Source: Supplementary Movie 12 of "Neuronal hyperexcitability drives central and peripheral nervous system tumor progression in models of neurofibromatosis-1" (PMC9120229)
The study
The authors compare neurons from mice carrying different germline Nf1 mutations, using electrode arrays and calcium imaging, and ask whether neuronal activity relates to nervous system tumours.

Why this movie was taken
It is the representative recording for one of three genotypes of dorsal root ganglion (DRG) cultures: wild type, Nf1+/neo and, here, Nf1+/1809 (heterozygous Arg1809Cys, a missense mutation found in patients). No drug is listed. Cells came from pups at postnatal day 4-10 and were cultured about 10 days. They are loaded with Fluo-8/AM, a calcium dye (grey, brighter when calcium rises). Single panel, wide-field imaging, 10x objective, 488 nm laser; the methods also mention LED photo-stimulation during recording. Images were collected at 15 Hz over a 1 x 1 mm field; whether this 300-frame, 300-pixel file keeps that rate and full field is not stated. No clock, scale bar or label shows which cells are neurons.

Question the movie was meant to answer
Do cells in Nf1+/1809 DRG cultures show calcium changes over time, and if so, where and how often?

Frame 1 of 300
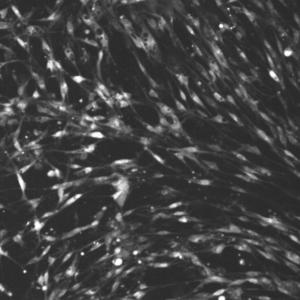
This dissociated sensory ganglion culture has regrown into a mixed sheet, and Fluo-8 reports resting calcium in every cell that took up the dye, not only in neurons. Most of the cells are slender and bipolar, lying in parallel streams that curve around cell-poor gaps; this shape and alignment suggest Schwann cells and fibroblasts. The few compact, round, bright bodies could be sensory neurons, which normally have rounded somata, but rounded or dying cells would look similar. Thin processes run between cells, though I cannot tell axons from glial extensions.

In sensory neurons, action potentials open voltage-gated calcium channels, producing a fast rise and a slower decay as pumps clear the calcium. Glia usually signal more slowly, through receptors and internal stores. Neurofibromin restrains Ras, and in other work its loss alters neuronal excitability. Here one Nf1 allele carries Arg1809Cys, a missense change outside the Ras-GAP domain, so the recording asks whether these cells fire calcium transients, and which ones do.

For now the cells differ widely in brightness, with some bright spindles beside dim neighbours. Because Fluo-8 is not ratiometric, dye loading and cell thickness could explain this as well as calcium; only change over time will reveal activity.

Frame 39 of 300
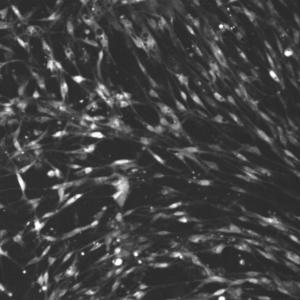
Most of the culture sits at resting calcium, but one diffuse patch at its upper edge may show a calcium rise. The patch brightens from about frame 8, peaks near frame 20 with its brightest part almost doubled above background, and has lost most of that gain by 39. Its outline stays fixed as it brightens and fades, which fits a stationary flat or out-of-focus cell better than drifting debris. Because it is so blurred, a change in height could look similar, so it remains only a candidate.

The spindle-shaped, probably glial or fibroblastic cells hold their brightness, and so do the compact round bodies that might be neurons. Calcium entry through channels and leak from stores is therefore probably being balanced by the pumps that remove it. The persistent contrast between bright and dim neighbours fits stable differences in dye loading, thickness or resting calcium, and argues against the bright cells having been caught mid-spike at the start.

If the file keeps 15 Hz, this is only about 2.5 seconds. Sensory neuron somata are often silent at rest in other work, and glial signals can be many seconds apart, so this quiet says little yet about the Arg1809Cys allele.

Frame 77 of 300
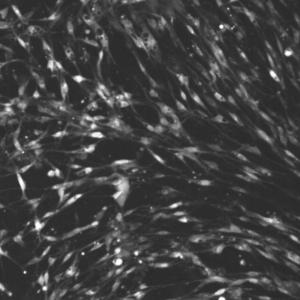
The culture stays quiet: neither the spindle-shaped, probably glial cells nor the compact round candidate neurons brighten and recover, and no calcium wave passes from cell to cell along the aligned streams. The diffuse patch at the upper edge only settles back to its starting level.

The spindles and compact bodies have now been quiet for about 5 seconds in total, if the file keeps 15 Hz. A burst of firing in a sensory neuron soma usually leaves calcium raised for a second or more in other work, so a large somatic transient would probably have shown. Single spikes, or signals in thin axons, could still be missed. Across the sheet the bright cells have lost about 5% of their Fluo-8 signal since the start; such a small, shared fall fits mild bleaching or dye loss and argues against a culture-wide calcium rise under the excitation light. Heterozygous Arg1809Cys has therefore not produced obvious continuous activity here, but infrequent firing remains possible.

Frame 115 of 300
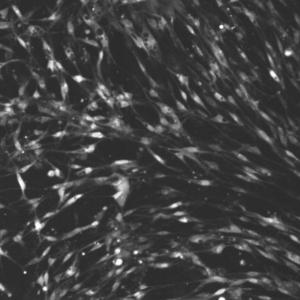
The spindle-shaped, probably glial or fibroblastic cells and the compact candidate neurons remain at rest: none shows a calcium rise and recovery. The pair of touching round bodies near the broad, fan-shaped cell shows no transient and fades only slightly, along with the rest of the sheet, as would be expected if strong dye loading, thickness or a steady calcium level, rather than repeated firing, makes them stand out. The diffuse patch at the upper edge brightens again between about frames 80 and 95, more weakly and slowly than the first time. If it is a cell, its calcium is fluctuating while its neighbours' is not.

No group of cells brightens together, so there is no sign of a shared response to a stimulus; whether the LED was switched on in this stretch is not stated. Dissociated sensory neurons form few synapses with one another in other work, so any spontaneous firing would more likely appear in scattered single cells than as network bursts. The record now covers about 7.6 seconds if the file keeps 15 Hz, still too short to rule out rare transients in Arg1809Cys cells.

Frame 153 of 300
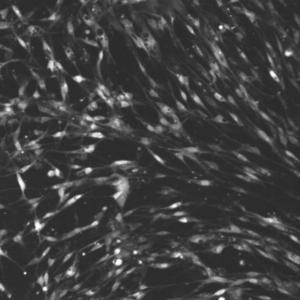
The culture stays at or near resting calcium halfway through the recording. No spindle-shaped, probably glial or fibroblastic cell, and no compact candidate neuron, brightens and then recovers, and the diffuse patch at the upper edge is mostly subsiding. In the crowded region around the touching round pair and the fan-shaped cell, no cell brightens against its neighbours, so local signalling between adjoining cells is not apparent either.

The silence of the spindles and compact bodies now spans about 10 seconds if the file keeps 15 Hz, which makes frequent, large somatic transients unlikely among the visible candidates. It does not exclude rare firing: a neuron active once a minute would usually be silent over a window this short. The compact bodies may also be non-neuronal, or neurons resting below spike threshold, and their lack of transients cannot separate these possibilities. Healthy responsiveness is equally untested, because no identifiable stimulus has evoked a calcium rise.

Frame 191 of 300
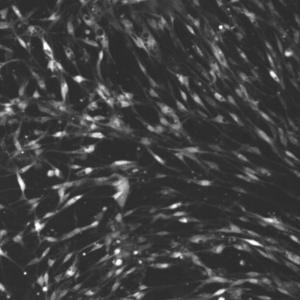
The quiet of the spindles breaks here: at least four scattered cells raise their cytosolic calcium, in most of them as a wave that travels along the cell. A spindle in the upper-left stream goes first, its upper process brightening at about frame 172 and its body at 177, with partial recovery by 191. In the distant lower-right stream a process brightens at about frame 175, the spindle body it joins at 185 and the opposite process around 191. A small cell below the fan-shaped cell brightens faintly from one end to the other between 177 and 180. A second elongated cell, just above the first, fires at about 186, beginning in its body rather than where the two meet.

Each bright body rises in 0.2 to 0.35 seconds if the file keeps 15 Hz, yet the front needs about a second to cross the lower-right cell, roughly 180 µm/s if the field is 1 mm wide. Spikes travel about 0.35 m/s along cultured sensory axons (PMC9058065), which would light the whole cell within one frame. Regenerative release from internal stores is therefore a likelier carrier, whether in glia, fibroblasts or neurons, though spikes could still trigger it. The first three cells start within about five frames although some lie most of a field apart, too far for a relay at this speed; a shared trigger or chance could explain that. Most neighbours and the compact bodies show no transient.

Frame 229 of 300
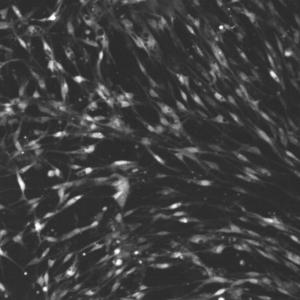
The active cells now clear their calcium while a new one fires. The distant lower-right spindle fades after its peak near frame 193 and is back to its resting level by about frame 223, and the first upper-left spindle has recovered by about 213. The second upper-left cell is slower and still holds over a third of its rise at 229. The faster recoveries take about two seconds if the file keeps 15 Hz, much longer than the rise. Pumps, exchangers and uptake into stores and mitochondria probably remove the calcium, with dye buffering slowing the decline.

Near the upper-left edge, a cell with long processes fires next: the process running to the edge brightens at about frame 217, the body at 218 to 219 and the opposite process by about 223, and the body is still near its peak at 229. The front crosses the cell at roughly 300 µm/s if the field is 1 mm wide, again far too slow for a conducted spike and more like a wave of store release. Its neighbours stay quiet, so the wave remains inside one cell. This cell starts more than 30 frames after the earlier ones, which does not look like one synchronous light-evoked response. So some cells in this Nf1+/1809 culture do produce transients, but one recording cannot attribute them to the mutation.

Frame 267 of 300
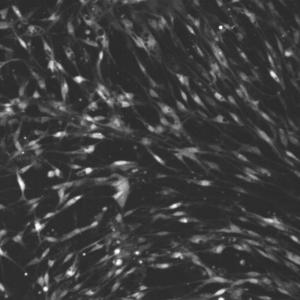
The culture continues its sparse activity: the edge cell clears its calcium while another cell fires in the centre. The edge cell falls to half its rise by about frame 247 and is back near rest by 255, roughly two seconds after its peak if the file keeps 15 Hz. The second upper-left cell also finishes recovering, by about frame 245. These slow falls again fit extrusion and uptake by pumps after a brief calcium load.

In the central stream, a slender spindle crosses other, steady cells. One of its processes is dim at 229 and brightens first, at about frames 232 to 234; its body follows at 236 to 237 and the opposite process at about 240. The body peaks near 241 and keeps about a quarter of its rise at 267. Process and body behave as parts of one cell, and the front passes along them at roughly 250 µm/s if the field is 1 mm wide. This repeats the process-to-body order of the lower-right spindle and again favours store release spreading through one cell over a conducted spike.

The overlapping cells and the compact round bodies show no transient, so contact does not carry the signal onward. The diffuse patch at the upper edge brightens weakly once more near frame 237. The central cell's spindle form leaves open whether it is a Schwann cell, a fibroblast or a neuron.

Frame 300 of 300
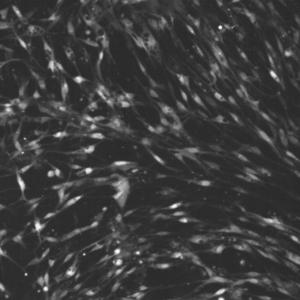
The culture ends the recording settling back to rest. The central spindle clears the last of its calcium by about frame 275, as pumps, exchangers and stores remove the remaining load. No other cell fires convincingly. One process of the edge cell brightens very faintly at about frame 285, followed by its body near 290, at less than a tenth of its first event; this may be a small second release, but it is close to the limit of detection. The central cell's event set off no visible relay, and the compact round bodies show no transient.

Over the whole recording, about 20 seconds if the file keeps 15 Hz, six scattered cells each showed one clear transient, five bright and one faint, all between about frames 172 and 275. The Nf1+/1809 culture therefore does produce calcium activity, but sparsely. Fast rises and slower falls could suggest neuronal spiking, but fronts that creep along single cells point to release from stores, which glia and fibroblasts can also use. Bright cells have lost about a quarter of their Fluo-8 signal since the start, fitting bleaching or dye loss more than falling calcium in every cell. Whether the activity is spontaneous or light-evoked, and whether it differs from wild type, needs stimulus timing and several matched cultures.

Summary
This dissociated DRG culture is a mixed sheet, with streams of spindle-shaped, probably glial or fibroblastic cells, a few compact round bodies, and neurons that cannot be identified without a marker. Fluo-8 reports the balance between calcium entry or store release and removal by pumps, exchangers and stores. In the spindles and compact bodies that balance held for about 170 frames (11 seconds, if the file keeps 15 Hz); only a diffuse patch at the upper edge, perhaps a flat or out-of-focus cell, brightened, strongest near frame 20 and weakly again later. A spindle in the upper-left stream then fired from frame 172, a distant lower-right spindle from 175 and a faint small cell below the fan-shaped cell at about 177. A second upper-left cell followed at 186, a cell near the upper-left edge at 217 to 219 and a slender central spindle at 232 to 237. Bodies rose in 0.2 to 0.35 seconds and mostly recovered in two to three and a half. In most of these cells calcium advanced along the cell at roughly 170 to 300 µm/s (if the field is 1 mm wide), about a thousand times slower than a spike in a sensory axon (0.35 m/s, PMC9058065). A wave of release from internal stores is therefore the likelier mechanism. By frame 300 the culture was near rest.

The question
The movie answers this partly. Calcium changes do occur in this Nf1+/1809 culture: six cells, in the upper-left, central, lower-centre and lower-right streams, each showed one clear transient, five of them bright. Frame 229 shows the edge cell bright in its body and processes, whereas it is dim at 153 and 300. Most cells, including the compact round bodies, showed no transient. "How often" is poorly answered: 20 seconds is short, only a very faint late rise in the edge cell and the uncertain patch hint at repeats, and small or brief signals may be missed. The movie does not show which cells are neurons or whether light evoked the events. The study's representative wild-type DRG recording also shows a handful of single-cell transients, so this movie alone gives no sign of a genotype effect.

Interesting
1. Calcium moves through single cells as a slow front, often from a process into the body and on into the opposite process. Store release through IP3 or ryanodine receptors would explain this; spikes alone would light the cell at once. Confidence in the order is high, in the mechanism moderate. Faster imaging, store depletion and tetrodotoxin would separate them.

2. The first three cells start within about five frames, although some lie most of a field apart, after 11 quiet seconds; the later starts are scattered. A shared trigger such as light, or chance, could explain this, but a relay at the measured speed could not. The wild-type recording has transients from its first seconds, so early quiet is not general. Confidence in the timing is high, in any cause low. Logging LED onset, and recording for longer with and without it, would test this.

3. The active cells are elongated, while the compact round bodies stay without transients. Isolated transients are known in satellite glia of living zebrafish ganglia (PMC10564127), so the active cells may be glia; the round bodies may be quiescent neurons or unhealthy cells. Two upper-left cells meet, yet the second starts in its body about ten frames later, so contact relay is unproven. Staining the same field for βIII-tubulin and S100, then applying potassium chloride and ATP, would help separate these.

